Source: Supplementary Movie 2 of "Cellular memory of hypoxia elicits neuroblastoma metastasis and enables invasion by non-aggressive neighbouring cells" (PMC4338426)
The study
The authors grow human neuroblastoma cells (SK-N-AS) at different oxygen levels, then implant or inject them into chick embryos and follow them by fluorescence imaging, to ask whether earlier oxygen conditions affect the cells' later behaviour.

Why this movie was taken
Two cell populations were mixed and injected together into the bloodstream of a chick embryo at day 3 of development (E3), then filmed live ex ovo. Green cells express EGFP and were precultured in 1% O2 for 3 days; red cells express dTomato and were precultured in 21% O2 for 3 days. The colours mark only which population a cell belongs to; no marker for vessels or embryo tissue is described. Single panel, epifluorescence, x10 objective, fast camera. The methods give 29 frames per s for such videos, and the matching still was taken 10 min after injection; whether both apply to this 170-frame file is unsure. No clock or scale bar is visible in the first and last frames.

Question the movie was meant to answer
How do the green and red cells behave in the embryo's blood vessels, and does their movement differ or not?

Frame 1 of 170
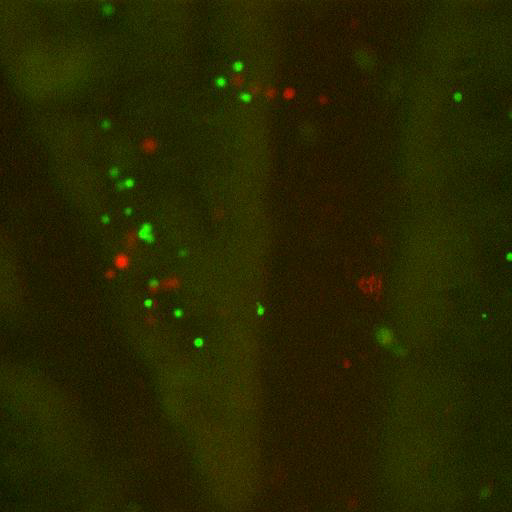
Human neuroblastoma cells have been put into the circulation of an E3 chick embryo, where a beating heart already drives blood in pulses through arteries, fine capillary networks and veins. A tumour cell there can travel with the blood, roll or stick on endothelium, or jam in a vessel narrower than itself. In many cells, low oxygen stabilises HIF proteins and can alter adhesion and motility genes. Mixing EGFP cells (1% O2 preculture) with dTomato cells (21% O2) exposes both to the same flow, so the movie can ask whether that history changes how they travel or arrest.

The broad dark bands converging around a wedge of autofluorescent tissue are probably large blood-filled vessels, darkened by haemoglobin absorption, though no vessel marker confirms this. Both populations are present, mostly as compact, rounded single cells with a few clusters. Many sit intermingled in a loose string along the wedge, as expected if they occupy small vessels there. Fewer lie over the wide band, where one dTomato patch is broken into fine comb-like lines, perhaps a cell or cluster moving during capture. One frame cannot separate arrested from circulating cells, and without the injected ratio, the counts cannot compare their retention.

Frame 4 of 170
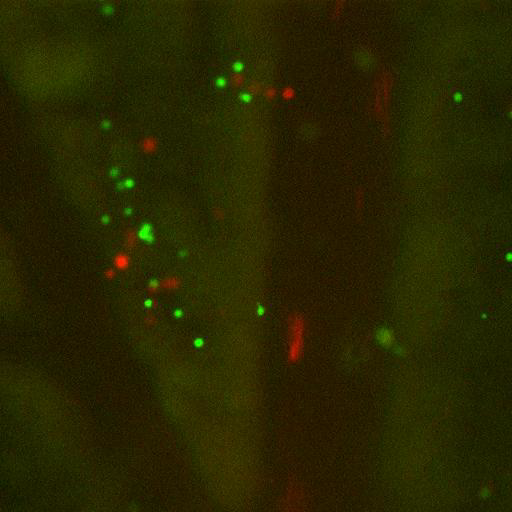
The blood in the wide band speeds up, probably at the start of a heartbeat's push, and carries dTomato cells along. The broken patch from the first note is a moving cell or cluster: it creeps at first, then travels several times farther per frame. Two smaller dTomato cells, one just beyond the arrested string, also pick up speed in the same direction, and a brighter one enters and streaks along the opposite side. Compact shapes giving way to streaks along the flow fit faster travel during each exposure. This supports the band being a flowing vessel; pulsatility suggests an artery, but does not prove it.

The EGFP and dTomato cells along the wedge hold their positions through this surge, so they are probably lodged or attached. Arrest therefore occurs in both populations. The clearest moving cells so far are dTomato; faint, blurred EGFP signals shift too, possibly out-of-focus cells, and so few passages cannot show a difference.

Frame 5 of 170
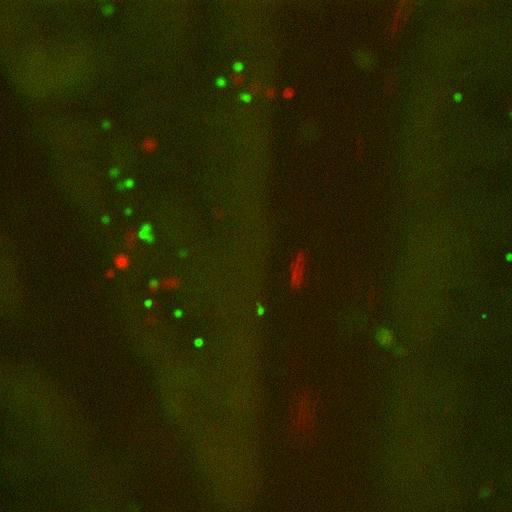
The pulse keeps driving blood along the wide vessel, and dTomato cells stay suspended in it. The bright dTomato cell or cluster that was just upstream of the EGFP cell on the vessel margin has travelled about seven to eight cell diameters in one frame, and a dimmer one follows at least as fast. Others nearer the opposite wall advance the same way over shorter distances. If cells are about 15 µm wide and 29 frames per second applies, that is roughly 3 mm/s at the surge. Such shared, parallel travel points to transport by plasma flow, since crawling or rolling on endothelium would be far slower.

The marginal EGFP cell, with its small projection, and the dTomato cell ending the string at the vessel edge both stay fixed. They are probably adherent, or held in smaller vessels at another depth. A very faint EGFP blur nearer the opposite wall also drifts downstream, by three to four diameters, so EGFP cells cannot be called absent from the flow.

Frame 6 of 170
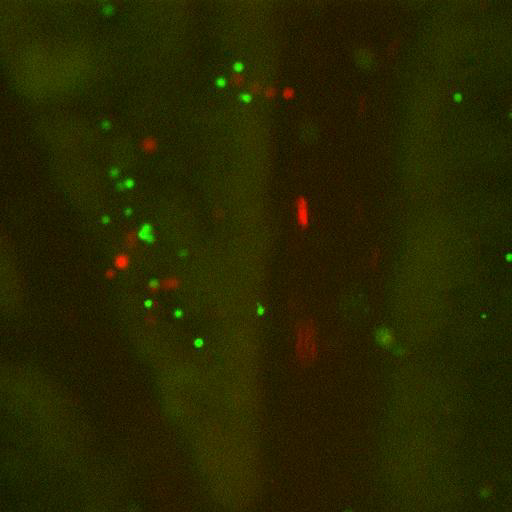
Blood in the wide vessel is still moving fast and carries suspended dTomato cells with it, in layers of different speed. The bright dTomato cell or cluster passes well beyond the marginal EGFP cell. The dimmer, blurrier one behind it covers more ground and narrows the gap, so it probably rides a faster layer at another depth. Smaller dTomato cells nearer the opposite wall advance only about half to two-thirds as far. This fits laminar flow, where drag at the endothelium slows the outer layers, so cell speed reflects position in the vessel as well as any preculture effect.

Travel runs from the wedge's tip toward its broad end. If the dark bands join at that tip, blood is entering a branch, which favours an artery, but flow in the other band is not evident.

The faint EGFP blur probably shifts the same way, more slowly, hinting that EGFP cells circulate too. The arrested cells of both populations do not move.

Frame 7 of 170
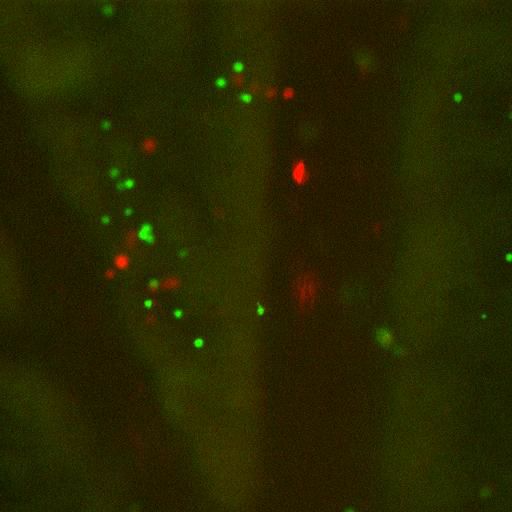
The push of the heartbeat is starting to fade, although blood still carries the suspended dTomato cells forward. The bright dTomato cell or cluster advances about four cell diameters, down from six in the previous frame and seven to eight at the surge, and its streak contracts to a shorter, broader, pointed shape. A small dTomato cell near the opposite wall also shortens, as expected if each exposure now captures less travel, though tumbling of a cluster could contribute to the bright one's change. At 29 frames per second, the fast phase so far lasts 0.1 to 0.15 s, plausible as part of one beat of a heart at this stage, which typically beats about 2.5 times a second [PMC3402486].

Speed layering persists: the dimmer, blurred cell still moves farthest and closes on the bright one, while the cell near the wall covers least. The faint EGFP blur has slowed much more, from between four and five diameters per frame at frame 4 to under one now. It may lie in slower flow, or the two signals may not sample the beat at quite the same moment. The marginal EGFP cell and the arrested string, containing both populations, resist this flow.

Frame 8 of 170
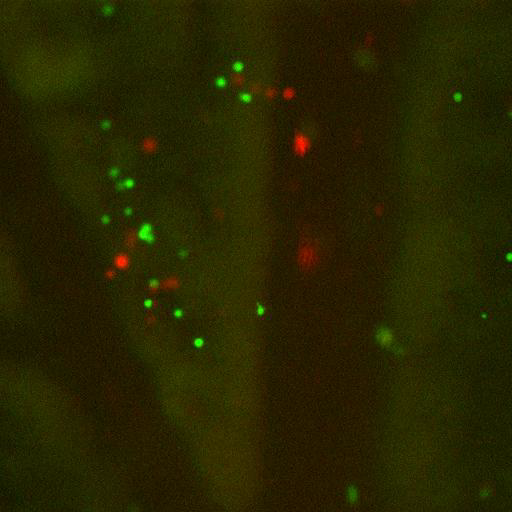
The heartbeat's push is clearly fading for the dTomato cells, which all slow together in the wide vessel. The bright cell or cluster covers about three cell diameters, down from about four, while the dimmer one behind it goes nearly four and the small one near the opposite wall just under two. This shared deceleration, with the layering preserved, fits weakening pulsatile flow better than cells braking individually on endothelium.

The EGFP signals tell a different story at this instant. The faint EGFP blur that had almost stopped leaps about nine diameters downstream and draws out into a broad streak, so it is a circulating cell, probably out of focus. A compact EGFP cell has also entered from upstream and is only partly in view. Cells precultured in 1% O2 therefore circulate here too. Since the blur surges while its dTomato neighbours slow, position in the vessel alone is a poor explanation; the two signals may sample different moments of the beat. The marginal EGFP cell and the mixed string remain fixed.

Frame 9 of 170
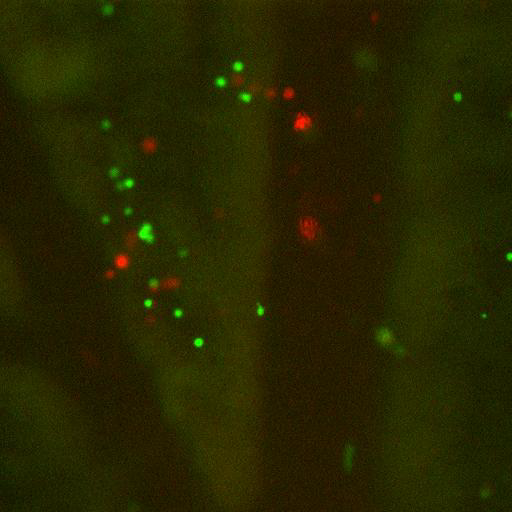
The dTomato cells in the wide vessel slow further as the heartbeat's push dies away, but they have not stopped. The bright cell or cluster advances about two cell diameters, the dimmer one nearly three, and the small cell near the opposite wall about one. With less travel per exposure, their outlines become compact; the bright one looks lobed, which favours a small cluster.

The EGFP cells do not share this pattern. The compact one, now fully in view, covers nearly four diameters, farther than any of these dTomato cells, and draws out into a longer, fainter streak. The blurred EGFP cell that began its leap in the previous frame travels well over ten more and is now leaving, so it moves with strong flow rather than being held. Both EGFP cells are thus surging while the dTomato cells decelerate. A faster layer could explain one of them, but not a whole population out of step, so different sampling of the beat is likelier than a preculture effect.

A separate, pale EGFP blur that the bright dTomato cluster passes does not move at all. The arrested cells of both populations stay put.

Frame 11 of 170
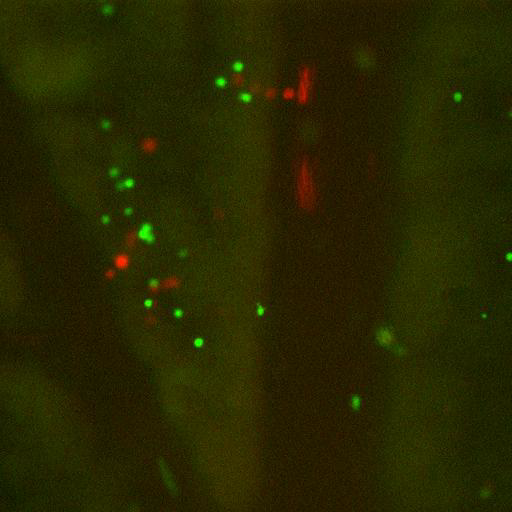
The heart has begun another beat, because the dTomato cells in the wide vessel nearly stall and then surge. The bright cluster, the dimmer one and the small cell near the opposite wall each creep less than one cell diameter; then the bright one jumps about two and the dimmer one about four, and both stretch into streaks. The previous surge began by frame 3, about eight frames earlier, so 29 frames per second would give about three and a half beats per second. That is fast beside the roughly 2.5 typical at this stage [PMC3402486], so either this heart is quick or the true frame rate is lower.

The circulating EGFP cell instead slows from about three diameters to just over two and becomes compact. Again it changes in the opposite sense to the dTomato cells; if the two signals were captured one after the other, they would sample different pulse phases.

An EGFP streak aligned with the other dark band now gives the first clear evidence of flow there. A very faint dTomato smear hints at travel away from the junction, which would favour a dividing artery. The arrested cells of both populations stay fixed.

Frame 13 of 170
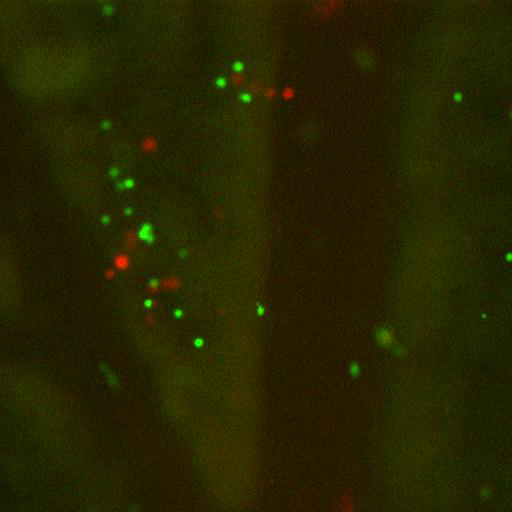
The new heartbeat's surge reaches full strength in the wide vessel. It flushes dTomato cells through: the bright cluster covers about nine cell diameters in one frame and the dimmer one about ten. By the current frame the bright one has left and the dimmer one is leaving, while another dTomato cell enters from upstream.

In the other dark band, the elongated EGFP cell travels away from the junction, about six diameters and then about five. Blood therefore diverges into both branches, which strongly favours a dividing artery.

The EGFP cell in the wide vessel slows to under two diameters per frame. EGFP cells slow in both branches while dTomato cells surge, and the last EGFP surge began about three frames before this dTomato one. One heart cannot push two cell types through the same vessel at different moments, so the two signals were probably recorded separately and overlaid, rather than hypoxic preculture changing transport.

The pale, static EGFP blur near the wedge side is unmoved by the surge, so it is an arrested out-of-focus cell or tissue autofluorescence. The mixed string holds as well.

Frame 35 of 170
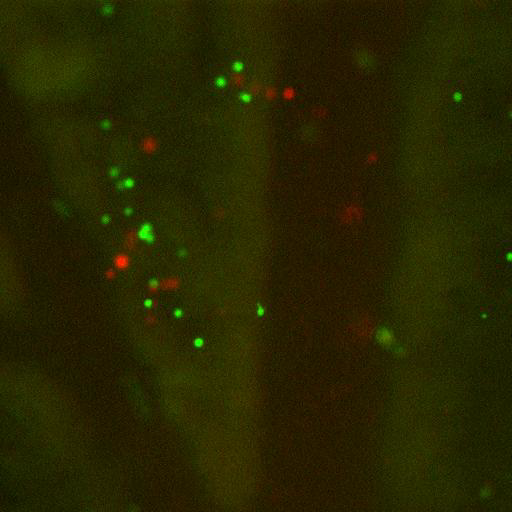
The artery keeps delivering both populations into both branches. Over whole heartbeats their pace differs between individual cells, but not in a way that can be pinned on oxygen history. Near the wide vessel's opposite wall, the EGFP cell already in view advances about 20 cell diameters per beat. Two dTomato cells passing in nearly the same lane cover about 30 and nearly 50. Depth is not resolved here, and a layered flow carries cells at different depths at very different speeds, so three cells cannot reveal a preculture effect or rule one out.

An EGFP cell also steps away from the junction along the wedge side of the other branch. A bright dTomato cell sweeps into the same branch around frames 20–24 and bends off, probably into a side vessel, strengthening the dividing-artery reading.

Streaks alternate between populations: EGFP is elongated while a neighbouring dTomato cell is compact, then the reverse. EGFP surges near frames 17 and 26, dTomato near 20 and 29, supporting the suspicion that the two signals sample different beat phases, so only distances over whole beats compare fairly.

The mixed string, marginal EGFP cell and other arrested cells stay fixed through this pulsatile flow. Their hold is firm, probably by wedging or adhesion, in both populations.

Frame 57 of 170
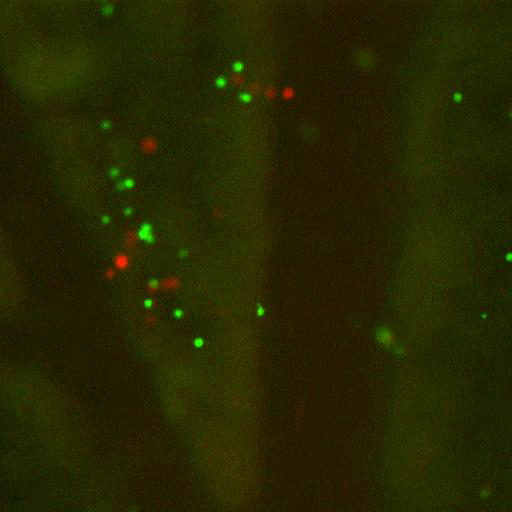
The arterial flow has carried away almost every suspended cell seen earlier and delivered few replacements, so by now only a very faint dTomato streak remains in the wide vessel and no EGFP cell is clearly in transit. The four dTomato cells there were gone within four frames, carried off in a surge. Later arrivals of both populations took the same upstream-to-downstream route. One dTomato cell, if correctly matched between samples, covered nearly twenty diameters in four frames, then only four to five in the next three, again fitting pulsatile flow. EGFP cells also kept passing along the other branch, away from the junction.

No new cell has lodged in view, so the thinning reflects transit rather than local capture. It may mean sparse, uneven arrival or upstream depletion; under a second of flow (at 29 frames per second) cannot decide.

The mixed string and marginal EGFP cell remain fixed. Lasting arrest and passive transport thus still occur in both populations, without visible dependence on preculture.

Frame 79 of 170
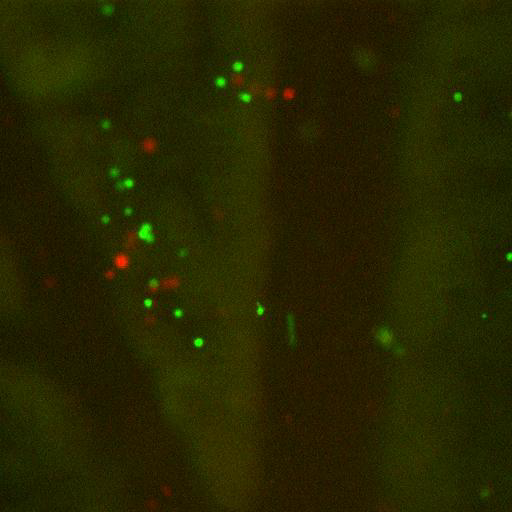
Upstream blood brings a fresh, sparse batch of tumour cells of both populations to the branching artery. The near-emptiness at frame 57 was therefore a gap in uneven arrival, not lasting depletion. An EGFP cell enters the wide vessel, covers roughly eight cell diameters in three frames and about nine to ten in the next four, then streams past the fixed marginal EGFP cell without stopping. A faint, broad EGFP signal, probably a cell at another depth, crosses nearer the opposite wall and moves fastest midway, as a pulse would drive it. A dTomato cell is also drawn into a long, faint streak as it passes.

Dim dTomato cells now occupy the other branch, where EGFP cells were seen before, so blood distributes both populations to both branches. The in-transit EGFP cell is stretched while these dTomato cells are compact, again fitting mismatched sampling of the beat rather than a preculture effect.

The mixed string and marginal EGFP cell hold. One faint EGFP cell is an exception: it had sat at the very edge of view beside the other branch since the start, and it fades out over about six frames, gone by frame 66. It may have been released or simply slipped out of view or focus. No cell joins the arrested ones, so capture in view remains rare compared with transit.

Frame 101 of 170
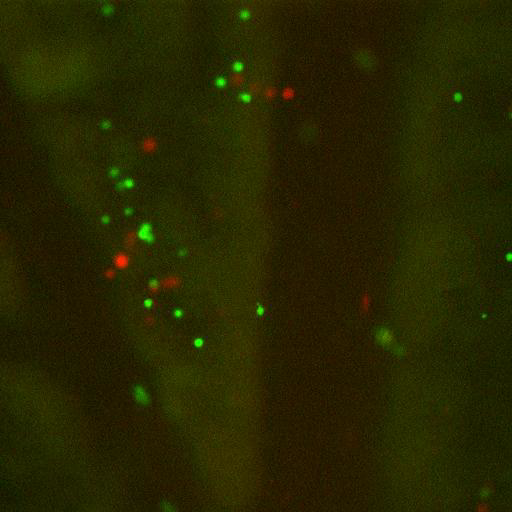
Most of the blood keeps running through both large branches, but one EGFP cell now seems to be diverted into a side route, which would show how a circulating cell reaches a smaller vessel. If it is the same cell throughout, the one passing the marginal EGFP cell at frame 79 goes about twelve diameters in four frames, three in three, then ten to eleven in four: an alternation that fits heartbeats. It then slows, turns nearly at right angles, crosses the vessel margin and enters the wedge at under one diameter per frame. A small side branch is the likeliest path, although slow travel along the wall at another depth is possible. It is still moving, so this is not yet an arrest.

A dTomato cell may cover some eighteen diameters in the last four frames along the wide vessel, while EGFP cells newly occupy the other branch. Both populations remain flow-borne; the difference in pace reflects route and pulse phase. The arrested cells hold.

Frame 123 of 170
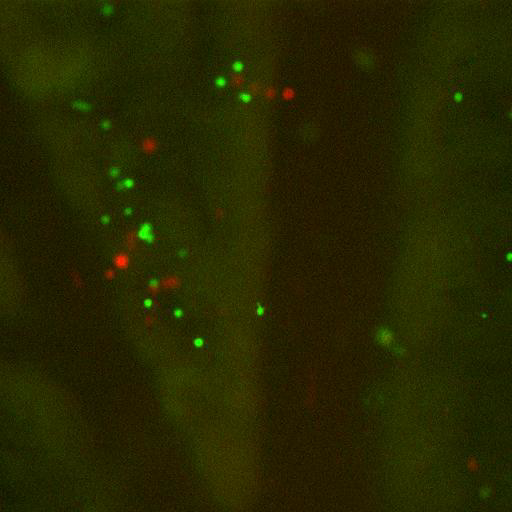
The EGFP cell that left the wide vessel is now flowing through the wedge toward the other branch, so it has entered a small vessel, probably part of a capillary network; this rules out slow travel along the wide vessel's wall. It nearly halts around frames 102–105, then advances in bursts: under one diameter per frame at first, nearly three at frames 115–116, about one afterwards, and two as it starts again at 123. The bursts come with the EGFP surges in the artery, so the heartbeat still reaches this vessel, although the cell travels much slower than in peak arterial transit, as expected where narrow vessels add resistance. It slips past the mixed string without sticking, so entering the microvasculature does not ensure arrest.

Beyond the wide vessel's opposite wall, a dTomato cell creeps four to five diameters past a fixed EGFP cell, stepping forward around frames 107 and 115–118 and nearly stopping after each step. The dTomato pulse has the same rhythm, so slow, pulsed flow in a small vessel is likelier than crawling; a brief hold on the wall is possible, but arrest is unproven.

EGFP then dTomato cells sweep along the other branch. Both populations therefore show fast and slow transport, with pace set mainly by route and pulse, while arrested cells hold.

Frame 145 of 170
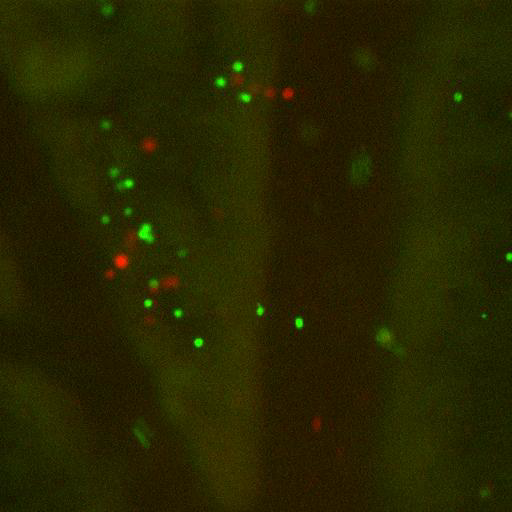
The tumour cells keep cycling through with the blood, and two uncertain cells prove to be transients. The EGFP cell crossing the wedge speeds up to over three diameters per frame, reaches the margin of the other branch by frame 125 and is gone in the next, so it was probably swept into that stream. The creeping dTomato cell beyond the wide vessel makes another step of three to four diameters at frames 124–126, pauses for about six frames, then turns aside at frame 133 and is carried out of view. Its steps keep the heartbeat's rhythm, so its pause was slow, pulsed flow or brief contact, not an arrest.

In the other branch, dTomato cells sweep from near the junction in bursts, and EGFP cells follow. In the wide vessel, EGFP cells are carried through as well, one compact and slow, another fainter and broader that runs much faster, probably at another depth.

Around frames 140–141 both populations are stretched almost together, whereas early in the movie EGFP surged about three frames ahead. The offset has drifted, as expected if the two signals were recorded at different times with slightly different heart rates.

The mixed arrested cells stay put, and no transport pattern here can be tied to preculture.

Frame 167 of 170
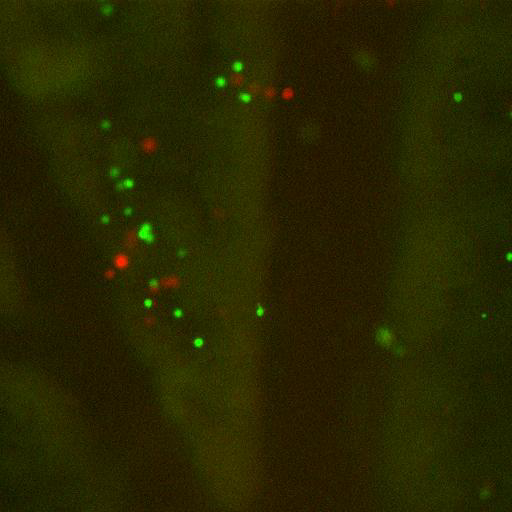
The heartbeat drives one more batch of both populations through the fork and then out of view, leaving almost no cells in transit. In the wide vessel, one EGFP cell travels 26–28 cell diameters in 15 frames, a dTomato cell about one diameter farther from the wedge-side wall about 38, and two others 40–45. A broad, blurred dTomato signal moves faster still, probably at another depth. Faster lanes away from the wall could account for part of this gap. But lanes only one diameter apart are a small difference, so depth probably matters too, and these few cells neither show nor exclude a preculture effect.

Both populations now surge in the same frames, near 149 and 158, though EGFP led by about three frames at the start. The arrested cells show the same drift: they rock slightly with each beat, EGFP about every 8.8 frames and dTomato about every 8.6. One heart cannot do both at once, so the two signals were almost certainly recorded one after the other, and cells seen side by side did not share the same blood.

The other branch gives a fairer comparison: an EGFP and then a dTomato cell each cover about 13 diameters in four frames before speeding up.

No passing cell lodges, and the mixed arrested cells hold. Arrest frequency cannot be compared, because the lodged cells were already there when filming began.

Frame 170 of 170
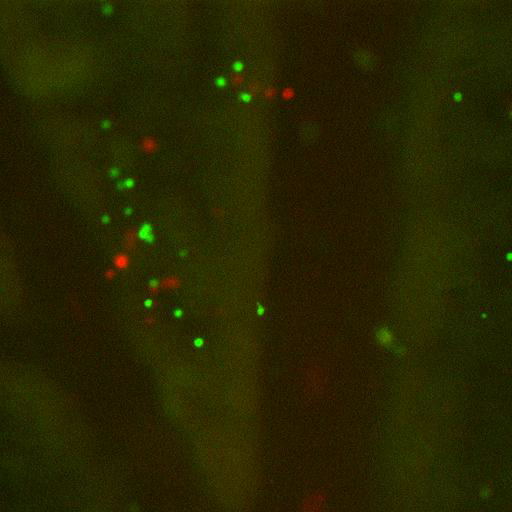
The artery brings in another sparse batch of tumour cells, so the near-empty stretch at frame 167 was again a gap in arrival. A broad, very faint dTomato signal in the wide vessel moves about six cell diameters downstream in one frame as a brighter dTomato cell enters behind it. A faint dTomato streak in the other branch suggests that blood still supplies both. A faint, broad EGFP cell also passes along the wide vessel's opposite wall, about nine to ten diameters per frame. Breadth and dimness probably mean these cells travel out of focus.

The mixed string and marginal EGFP cell hold, and nothing new lodges. Across the whole movie, flow carries EGFP (1% O2) and dTomato (21% O2) cells along shared routes in the same pulsed way. Their per-beat distances overlap widely, though the slowest cells in the wide vessel happen to be EGFP. With few cells, unknown depth and separately recorded signals, that is not evidence of a preculture effect, and a subtle difference, or one in arrest frequency, would need larger counts, the injected ratio and longer follow-up.

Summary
The chick heart drives pulses of blood through what is probably a dividing artery, and tumour cells of both populations ride in it. From frame 1, EGFP and dTomato cells also sit fixed in the tissue wedge between the branches, probably in small vessels. dTomato cells surge at frames 3–6, nearly stall at 9–10 and surge again at 11–13; a beat lasts about 8.6–8.8 frames (0.3 s, if 29 frames per second applies). By frame 13, cells leave the junction along both branches, so the fork divides the flow. Cells in one vessel travel at different speeds, as layered flow would produce. Delivery is uneven: sparse near frame 57, renewed by 79, sparse again at 167 and resuming by 170. Around frames 96–125 (about one second), one EGFP cell leaves the wide branch, crosses the wedge in heartbeat-timed bursts and vanishes at the margin of the other branch. The fixed cells hold through frame 170 (about 6 s) and gain no members; the one exception is a faint EGFP cell at the edge of view that disappears by frame 66, released or merely out of sight.

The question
The movie answers partly. Both populations behave in the same two ways: some cells are carried passively with the blood, others stay fixed. Both use both branches, and in the narrower comparison (frames 144–157) an EGFP and a dTomato cell cover about 13 diameters in four frames each. In the wide vessel, whole-beat distances overlap widely, roughly 15–47 cell diameters for EGFP and 20–50 for dTomato. The slowest cells followed there are EGFP, but with about eight and a dozen cells and unknown depth this does not show a preculture effect. The two signals were almost certainly recorded one after the other: EGFP surges lead by about three frames at the start and coincide by the end, and even fixed cells rock at slightly different rates. Momentary speeds therefore compare poorly. About 20 EGFP and a dozen dTomato cells are fixed in and beside the wedge, but they lodged before filming and the injected ratio is unknown, so arrest frequency is unanswered.

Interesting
First, fixed cells of both populations cluster together within the wedge. Local vessel geometry or a shared adhesive endothelium may trap them regardless of oxygen history. Clustering is clear; the cause is a guess. Labelled endothelium and injected beads of matching size could separate wedging from adhesion.

Second, an EGFP cell crosses this wedge without lasting arrest. It almost halts at frames 102–105, then moves on in bursts, so small vessels probably connect the two branches and leave passages wide enough for tumour cells. Between bursts it goes about one diameter per frame, perhaps 0.4 mm/s; flow of about that speed is permissive for tumour-cell adhesion in other work [PMC8222393]. The cell can be followed frame by frame, but the vessel itself is not seen. Fluorescent dextran angiography would map the path and its width.

Third, an EGFP cell with a small projection holds at the wide vessel's margin throughout. Adhesion to the wall would let cells arrest without being squeezed, as described for other tumour cells in vessels wider than themselves [PMC7664432], but it may instead occupy a smaller vessel above or below. Its immobility is certain, adhesion is not. Confocal imaging with an endothelial marker would place it; integrin-blocking antibodies before injection would test whether such arrests become rarer.

